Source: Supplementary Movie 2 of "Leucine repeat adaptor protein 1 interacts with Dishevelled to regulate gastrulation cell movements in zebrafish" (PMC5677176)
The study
The authors made zebrafish carrying a TALEN-induced frameshift mutation in lurap1, which encodes an adaptor protein, and test what this gene does in the cell movements of gastrulation.

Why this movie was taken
It is part of the basic description of cell movement in the mutant, and is paired with a wild-type movie of the same region. The embryo is a maternal-zygotic lurap1 mutant (no normal maternal or zygotic gene product expected), filmed live at 90% epiboly by differential interference contrast, without fluorescent labels. Single panel; anterior is at the top and the notochord, labelled in the first frame beyond a white dashed line, is on the right. Lateral cells are to its left. Coloured dots mark 20 randomly selected cells and the lines trailing them are their tracked paths; the colours only tell cells apart. Recording lasts 30 min, with images every 15 or 30 s (which interval applies here is not stated). No clock or scale bar is visible in the frames supplied.

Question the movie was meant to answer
How do lateral cells in this mutant move relative to the notochord: in what direction, along what kind of path, and how far?

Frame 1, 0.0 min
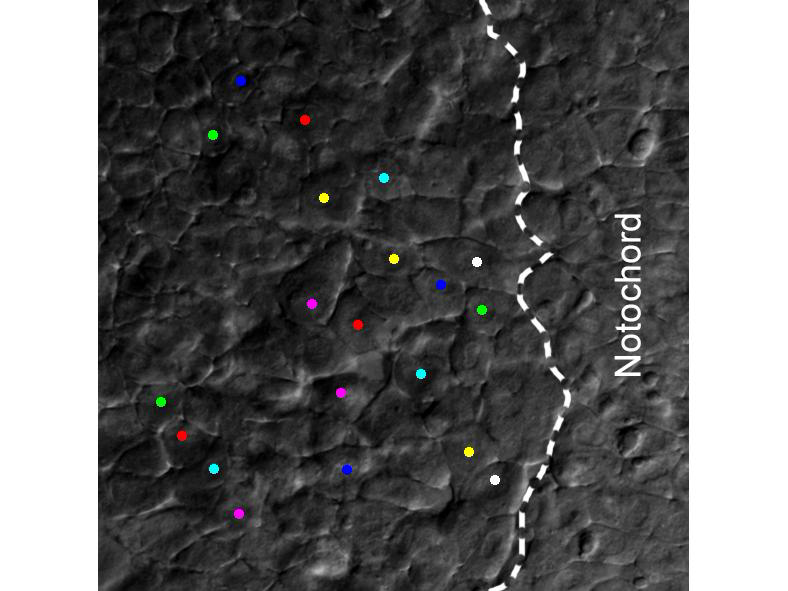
Gastrulation is narrowing this embryo toward its dorsal midline while lengthening it from head to tail. At 90% epiboly, lateral mesoderm cells normally converge on the notochord. In other zebrafish work, they become elongated and polarised across the midline axis, and non-canonical Wnt/planar cell polarity signalling helps orient their protrusions, so that their paths become fairly straight and dorsally directed. Cells nearer the midline also intercalate, which drives extension. Such movement needs actomyosin contractility coordinated with adhesion to neighbours. In cultured cells, Lurap1 links the kinase MRCK to Myosin 18A and supports actomyosin flow behind the leading edge. Its loss could therefore plausibly weaken traction or polarity here, but whether it does is the question.

The tissue is intact at the start: lateral cells are closely packed, with only small apparent spaces between some of them, and a notochord domain has formed, its outlined edge still irregular. Cell shapes are mixed. Many anterior-lateral cells are compact and polygonal, whereas some nearer the notochord are stretched toward it and others lie obliquely or are rounded. Without the wild-type partner, this mixture cannot be called a defect. The 20 marked cells, spread from beside the notochord to far lateral, have no paths yet, so their direction, persistence and distance remain unknown.

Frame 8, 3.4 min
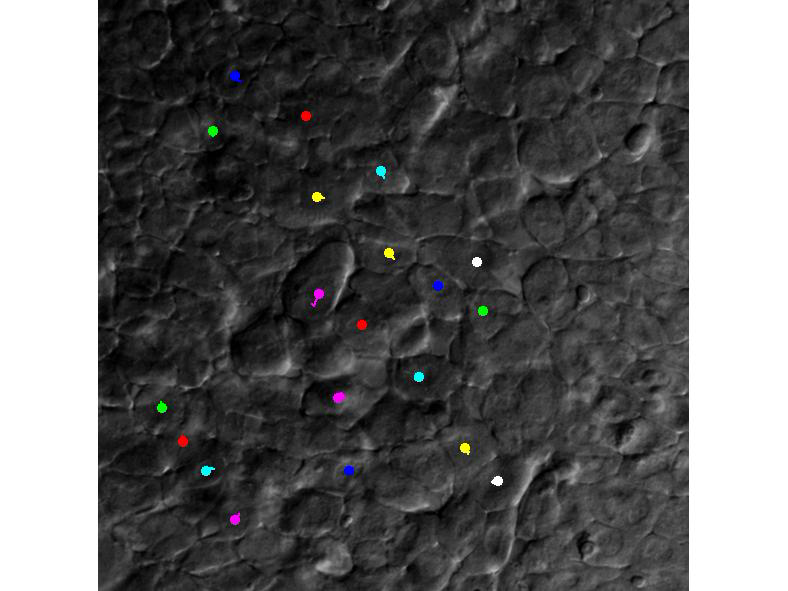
The lateral tissue is lengthening slightly along the head-to-tail axis but hardly converging yet. Only about 2 min of real motion is shown, because the opening image is held for the first 1.5 min. Most tracked anterior-lateral cells edge anteriorly, while several posterior-lateral cells slip posteriorly. Uniform embryo drift would not produce this separation, so it probably reflects early extension. Toward the notochord, there is almost no net progress: three cells beside it stay nearly in place, several farther out shift slightly away, and only a few advance dorsally. All displacements are well under one cell diameter, so these short paths cannot yet establish poor directionality or persistence.

The clearest mover is a mid-lateral cell whose tracked point shifts dorsally and anteriorly, all after 1.5 min, as its pointed anterior end is drawn in and its angular outline becomes a smoother oval. Cortical tension is probably rounding it, perhaps before division, so part of this shift may be shape change and not travel. Neighbours remain in contact, so the tissue remains cohesive. Weakened contractility or polarity in the mutant could explain the poor dorsal advance, but so could the short interval.

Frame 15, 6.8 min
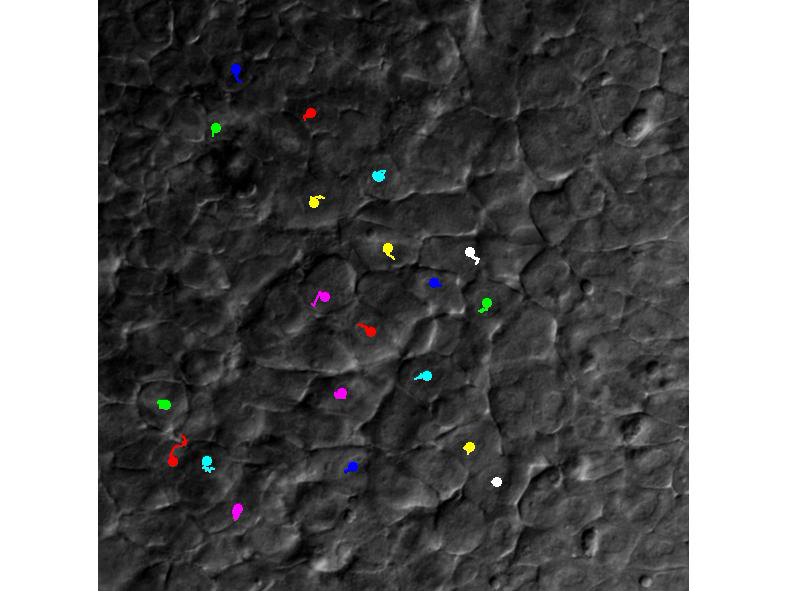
Mid-lateral cells are beginning to edge toward the notochord, but only slowly and not all together. The previously clearest mover turns from its anterior course to head almost directly dorsally, giving a kinked path. Most steps remain well under a cell diameter.

Farther out, headings disagree even between neighbours. One far-lateral cell slips posteriorly and away from the midline by roughly half a cell diameter, while the cell beside it loops anteriorly. Two posterior-lateral cells also reverse their earlier posterior drift, so the head-to-tail separation has not held up among the lateral cells. The notochord domain itself does lengthen: its anterior rounded structure moves anteriorly by about a third of a cell diameter, its posterior one far less. Adjacent lateral cells diverging like this argues against drift and suggests local jostling or neighbour exchange. Weakly oriented protrusions or traction in the mutant could produce it, but so could normal lateral-cell meandering.

The oval cell keeps rounding: its in-focus outline contracts steadily toward a circle, and by 6.8 min a faint second rounded outline lies at its posterior-lateral side. Mitotic rounding is now the likelier reading, so its small dorsal shift should not be taken as migration; no chromosomes are visible.

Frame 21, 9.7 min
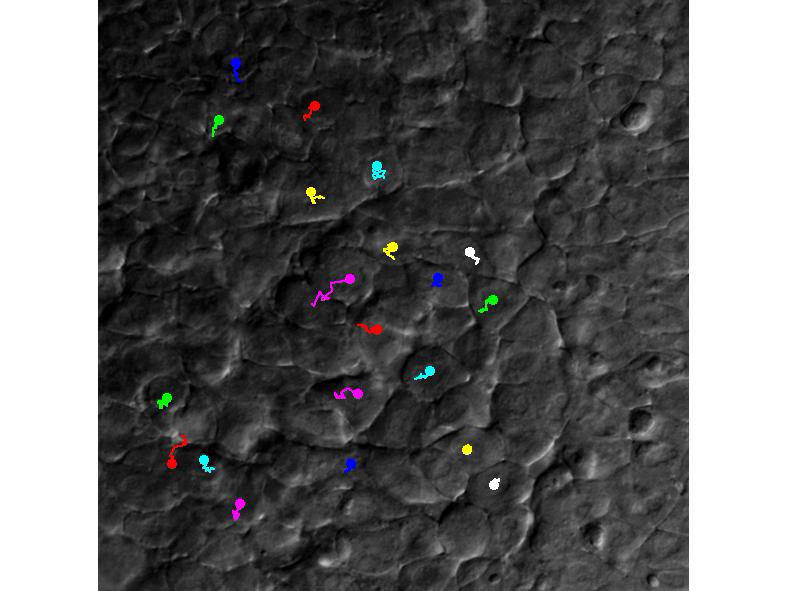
The mid-lateral cell that had been the clearest mover is probably dividing, so its burst of movement is not simple migration. The rounded cell becomes two-lobed by about 7.7 min, with a cleft between two rounded profiles of similar size set obliquely across the mediolateral axis. Small bulges then fringe the margin up to 9.7 min, resembling the blebbing other cells show at cytokinesis. The tracked point goes with the dorsal-anterior profile, stepping anteriorly and then lunging dorsally between about 8 and 9 min, half a cell diameter in all; separation of daughters could account for most of this. The second profile came into view gradually and no chromosomes are visible, so a neighbour rising into focus is not excluded.

A more posterior mid-lateral cell, almost stationary before, advances by about a third of a cell diameter along a shallow arc, more than the notochord domain shifts. It is the better evidence that loss of Lurap1 does not abolish dorsal migration in every cell.

The anterior-lateral cells drift mainly anteriorly, two posterior cells beside the notochord shift slightly posteriorly and away, and the far-lateral cell that slipped posteriorly has largely paused. Convergence remains uneven, with modest extension possible, but the missing wild-type comparison leaves any mutant defect unproven.

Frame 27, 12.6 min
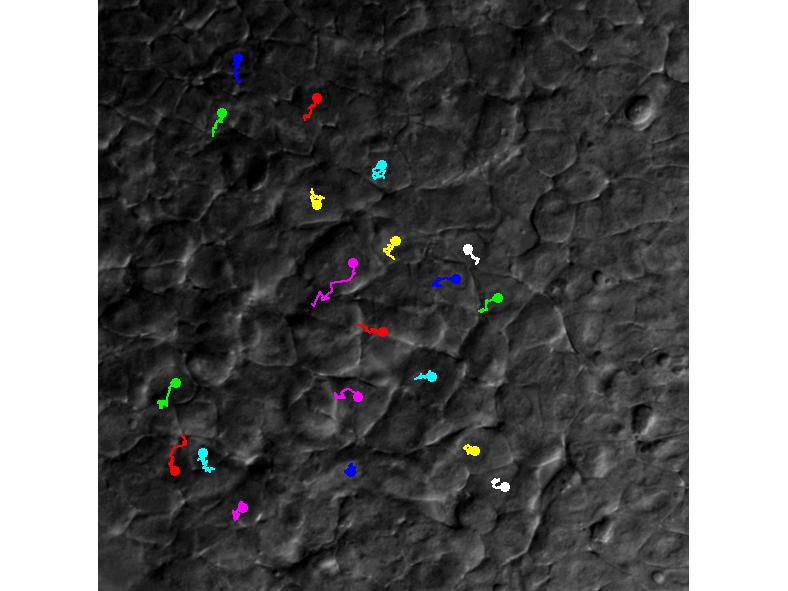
Dorsal movement continues in short, unsynchronised bouts, and the cells advancing are no longer the same ones. A nearly stationary cell close to the notochord now moves almost straight toward it by about a third of a cell diameter, mostly before 11 min. Meanwhile the tracked half of the dividing pair, the earlier leader, turns anteriorly and gains little dorsally, and the cell that had advanced along an arc stalls. A far-lateral cell also steps anteriorly and dorsally, then pauses. This start-stop turnover suggests that traction or local resistance changes from cell to cell, in the mutant or perhaps normally.

The two posterior cells beside the notochord reverse and edge toward it. Such small dorsal steps may overstate convergence, because the posterior notochord domain shifts by nearly as much.

Most anterior-lateral cells still creep anteriorly while several posterior cells slip posteriorly, again compatible with weak extension. Exceptions include an anterior-lateral cell that reverses posteriorly, so local rearrangement remains substantial.

The earlier leader looks like a daughter leaving mitosis: a rounded, nucleus-like outline appears in it from about 10.2 min, and its smooth margin becomes angular as it respreads. The probable sister stays behind it, its in-focus profile shrinking as it flattens or leaves the focal plane.

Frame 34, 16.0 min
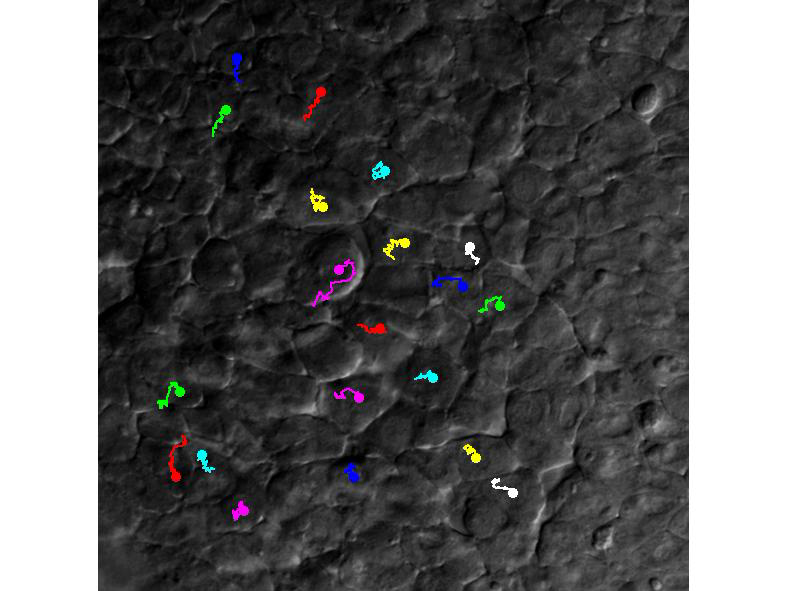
Convergence remains intermittent, and the earlier leader loses ground: it reverses away from the notochord by roughly a quarter of a cell diameter, mostly after 13.5 min. Its dorsal margin changes from angular to a smooth, high-contrast arc by 16 min, suggesting that cortical tension is rounding the cell again as its tracked point shifts back, perhaps with loss of a forward protrusion. A second mitosis is implausible only minutes after the probable first, so retraction during uneven respreading or a change in focal level is likelier.

Elsewhere, the two mid-lateral cells just posterior to the leader barely move. Modest dorsal steps come from a neighbour in front of the leader, a cell nearer the notochord and one far-lateral cell, the latter two also slipping posteriorly.

Several posterior cells now move posteriorly while one anterior-lateral cell continues anteriorly, again fitting weak extension; the notochord domain separates in the same way. The neighbours of that anterior cell scarcely advance anteriorly, however, so the separation is not uniform. Unstable traction in the mutant could explain the reversals, but shape change alone could explain the leader's.

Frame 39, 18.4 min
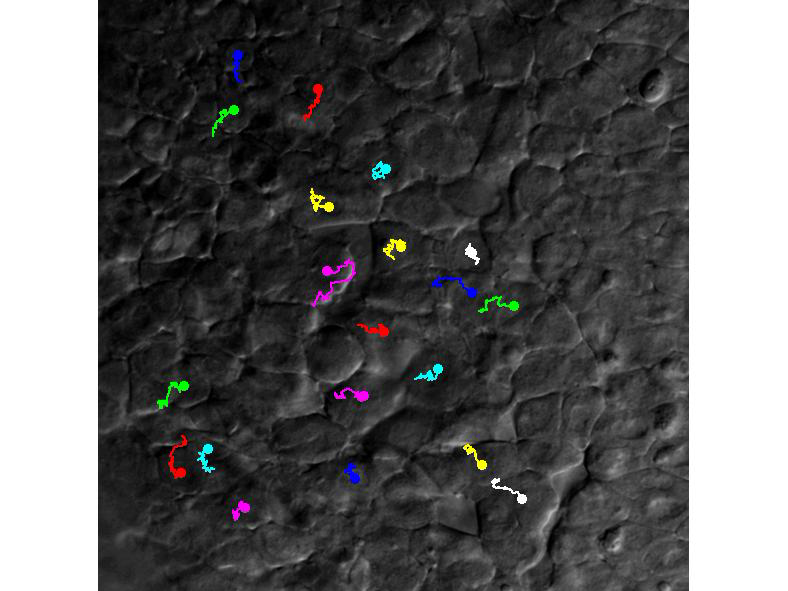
Cells closest to the notochord now take the clearest dorsal steps, but this may not be true convergence. The farthest gains about a quarter of a cell diameter, and neighbours, including two posterior cells, advance less while slipping posteriorly. The adjacent notochord edge and rounded structures within the notochord domain shift the same way by a similar amount, so these cells are probably carried with the tissue and gain little on the notochord itself. Far-lateral and mid-lateral cells move less, so whole-field drift alone does not explain the pattern; local pulling or deformation could. Extension continues along the midline, where the anterior notochord structure moves anteriorly and the posterior one slips back.

The earlier leader retreats by another fifth to quarter of a diameter as its smooth dorsal arc shrinks and breaks up, with a small bulge at its margin around 17.4 min. Membrane blebbing or changing focal level could explain this. The untracked cell behind it becomes plainly circular, consistent with cortical rounding. One mid-lateral marker jumps anteriorly at 18.4 min while its cell outline hardly moves, so that step is probably tracking error and not a change of heading.

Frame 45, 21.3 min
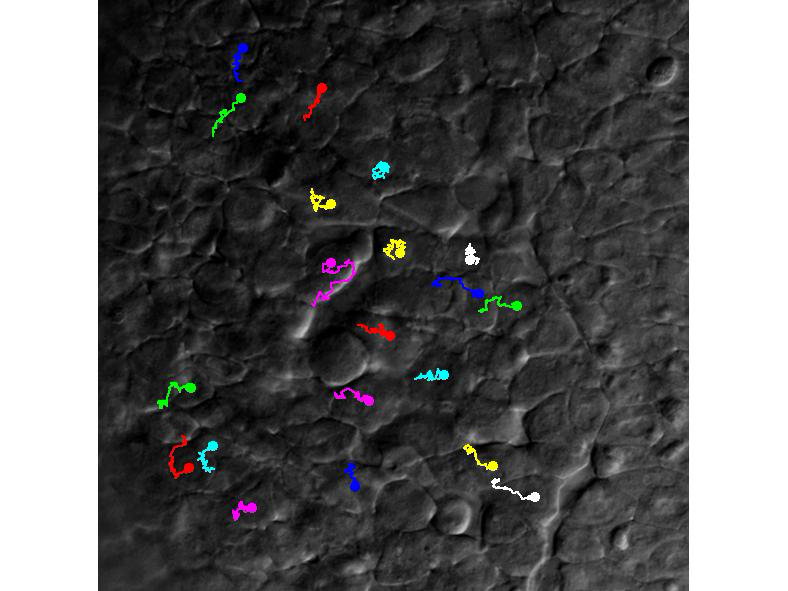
Extension is now clearer than convergence. Anterior-lateral cells and a rounded structure in the anterior notochord domain move anteriorly, while several mid-lateral and posterior cells slip posteriorly, so tissue on the two sides separates along the head-to-tail axis. The far-lateral cells do not share this pattern, and two of them creep anteriorly. Most tracked cells shift slightly dorsally, fastest in the two posterior cells beside the notochord at roughly a quarter of a cell diameter. The notochord edge and its rounded structures cover between a third and most of that distance, so tissue carriage explains much of the step and little is gained on the notochord.

The earlier leader stops retreating and turns anteriorly. By 21.3 min a short-lived bulge stands on its dorsal margin, and a long, smooth margin separates it from the circular cell behind. Blebbing with contact loosening could explain this, as could focal change. Neither cell visibly divides.

In a gap between cells near the posterior notochord, a smooth sphere appears at about 20.8 min and is already larger by 21.3 min. Such fast, smooth swelling resembles a large bleb pushing into free space, as when membrane lifts off a weakened cortex, though a rounded cell rising into focus is possible. The cell just lateral to it is itself becoming round.

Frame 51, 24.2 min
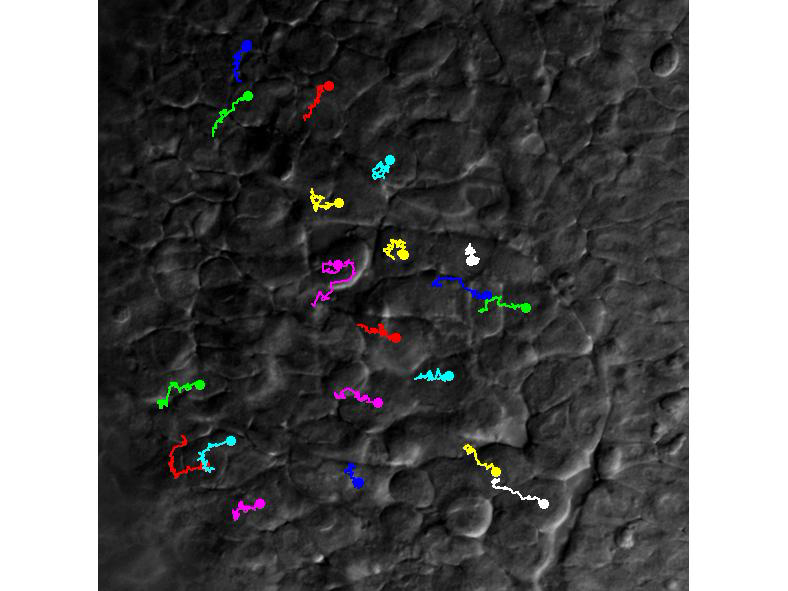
Dorsal movement now reaches the far-lateral cells. Of two neighbours that had diverged earlier, one moves dorsally by about a third of a cell diameter, farther than the notochord edge or its rounded structures shift, so it probably gains real ground on the midline. The other moves only about half as far, roughly keeping pace with the notochord. The first moves steadily after about 22.3 min. Active traction or a local tissue pull could drive it; either way, loss of Lurap1 does not prevent such a run. Most other cells gain less dorsally, and one beside the notochord barely moves.

Two untracked rounded cells divide. The circular cell behind the earlier leader elongates and gives way to two smaller rounded profiles by 22.7–23.2 min, and a round posterior cell lateral to the notochord elongates and cleaves into two at 23.2–23.7 min. Both pairs lie head-to-tail, and this separation adds a little length locally. The earlier rounding of these cells was therefore mitotic, although chromosomes cannot be seen.

Beside the second pair, the smooth sphere swells to nearly a cell diameter and then stops growing. The leader itself remains single and edges dorsally.

Extension persists near the midline, where the anterior notochord structure moves anteriorly while posterior cells beside the notochord slip posteriorly.

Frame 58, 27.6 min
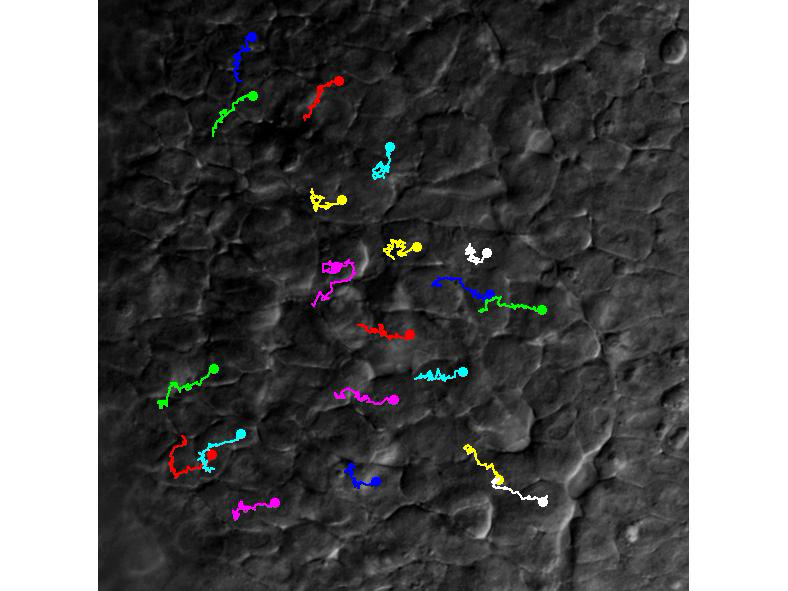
Convergence now involves a broad band of mid-lateral cells moving largely together. Several advance dorsally by about a third of a cell diameter, roughly twice the shift of rounded structures in the notochord domain, so they probably gain real ground. A posterior-lateral cell that had wandered with little net progress turns dorsally after 25.2 min. Better aligned traction or a regional pull could explain this. The focal level appears to change between 25.2 and 26.1 min, so part of that step is uncertain.

The far-lateral cells also advance, most strongly a cell that moves obliquely dorsally and anteriorly by about half a diameter. Dorsal movement thus remains possible without Lurap1, although most paths are still bent. The two posterior cells beside the notochord, previously among the fastest, nearly stop dorsally, and the earlier leader is almost stationary.

Extension is less evident: anterior cells keep moving anteriorly, but only one posterior tracked cell slips clearly posteriorly. I see no new division.

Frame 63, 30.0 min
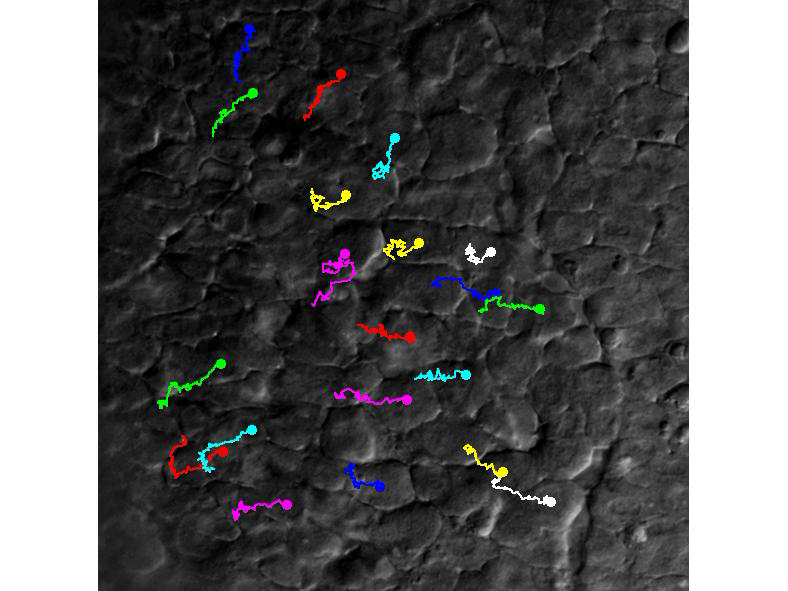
Dorsal movement shifts back to the far-lateral mesoderm. Three posterior far-lateral neighbours and one mid-lateral cell move dorsally by about a quarter of a cell diameter, only slightly more than the posterior notochord edge and its rounded structure, so they close little distance. Their steady, parallel movement fits aligned traction or a regional pull. The mid-lateral band that advanced together has mostly stalled, so its coordination was brief. The earlier leader resumes moving anteriorly and dorsally, and its smooth margin straightens; it may be respreading, although focus also changes. The smooth sphere near the posterior notochord has lost most of its outline.

Anterior cells still move anteriorly and one posterior cell slips posteriorly, but a posterior cell beside the notochord reverses anteriorly, leaving extension weak and uneven.

Over 30 min, all 20 cells end displaced dorsally, by roughly a fifth of a cell diameter to one and a third. The notochord domain and its edge shift the same way by about half to just over one diameter, so on average the cells make almost no net approach to it. Many anterior-lateral paths are mainly anterior, while posterior ones are more dorsal but jagged. Cells without Lurap1 therefore travel with the dorsal tissue but scarcely converge on the notochord beyond brief runs; weak polarity or traction is plausible, but a defect requires the wild-type comparison.

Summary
During gastrulation, mesoderm cells converge on the midline and intercalate, narrowing and lengthening the body axis. In other zebrafish work this needs polarised protrusions, actomyosin traction and adhesion; blastoderm cells without Lurap1 have disordered cortical actin and reduced cohesion (PMC8699034).

Here, cells lacking Lurap1 stayed in a continuous tissue but advanced in unsynchronised bouts. Early movement (1.5–7 min, after a held opening image) was small and inconsistent. An apparent mid-lateral leader rounded, probably divided (7.7–9 min), and its tracked half lunged dorsally, then retreated (13–18 min). Two untracked neighbours divided at 22.7–23.7 min. Dorsal steps became more widespread from about 22 min, mostly among far-lateral and mid-lateral cells.

All 20 cells ended displaced dorsally, but the notochord domain and its edge shifted the same way by a similar amount, so most cells gained little or nothing on it. Runs that gained ground were brief or local. Extension was better supported: by 30 min, anterior cells had moved anteriorly and most posterior cells near the midline posteriorly.

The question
The movie answers this partly, and the paired wild-type movie completes it. In the field, every mutant cell moved dorsally, from about a fifth of a cell diameter to one and a third. Anterior-lateral cells headed mainly anteriorly; mid-lateral cells mainly dorsally; and far-lateral cells dorsally, several with an anterior component.

Paths range from fairly direct to looped: the leader reverses (13–18 min), and one far-lateral cell detours posteriorly (mainly 3.4–16 min) before turning dorsally. Over 2-min steps, net displacement averages 60% of path length, and 30% of steps make no dorsal progress. In the wild-type embryo these values are 90% and 7%, all 20 cells head within 30 degrees of dorsal (11 of 20 here), and mean dorsal displacement is about 2.2 times greater if magnifications match. Wild-type cells outpace their own shifting notochord, whereas average net approach here is near zero. In the Lurap1-rescued embryo, paths are again straight and long. Slow, poorly persistent convergence therefore fits loss of Lurap1, with one embryo per condition and no scale bar. DIC does not show whether polarity, traction or adhesion fails.

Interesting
First, the notochord domain lengthens by roughly a fifth: its anterior rounded structure moves far anteriorly while a posterior one barely does (1.5–30.0 min), and a middle one moves in between, as in uniform stretching. The wild-type domain stretches about as much. Extension may therefore proceed with little lateral convergence, through local intercalation or tissue thinning. Confidence is moderate; membrane-labelled volumetric imaging and strain maps in both genotypes would test it.

Second, neighbours change order. Beside the notochord, one cell overtakes a slower neighbour between 16.0 and 24.2 min, and two far-lateral cells swap head-to-tail order. This suggests intercalation without Lurap1. The reordering is clear, but contact exchange is not; segmenting junctions and mapping their orientation would test whether it is polarised.

Third, the most conspicuous "migration" was probably division: the leader's lunge coincides with cleavage into two rounded profiles. Mitotic cells should be excluded when persistence is measured. Confidence is moderate, because one profile emerged gradually; histone imaging would settle it. A smooth sphere that swelled in a gap near the notochord within about 2 min (20.8–22.7 min) resembles a giant bleb, which a weakened cortex could permit; cortical actin and membrane reporters in both genotypes would test this.

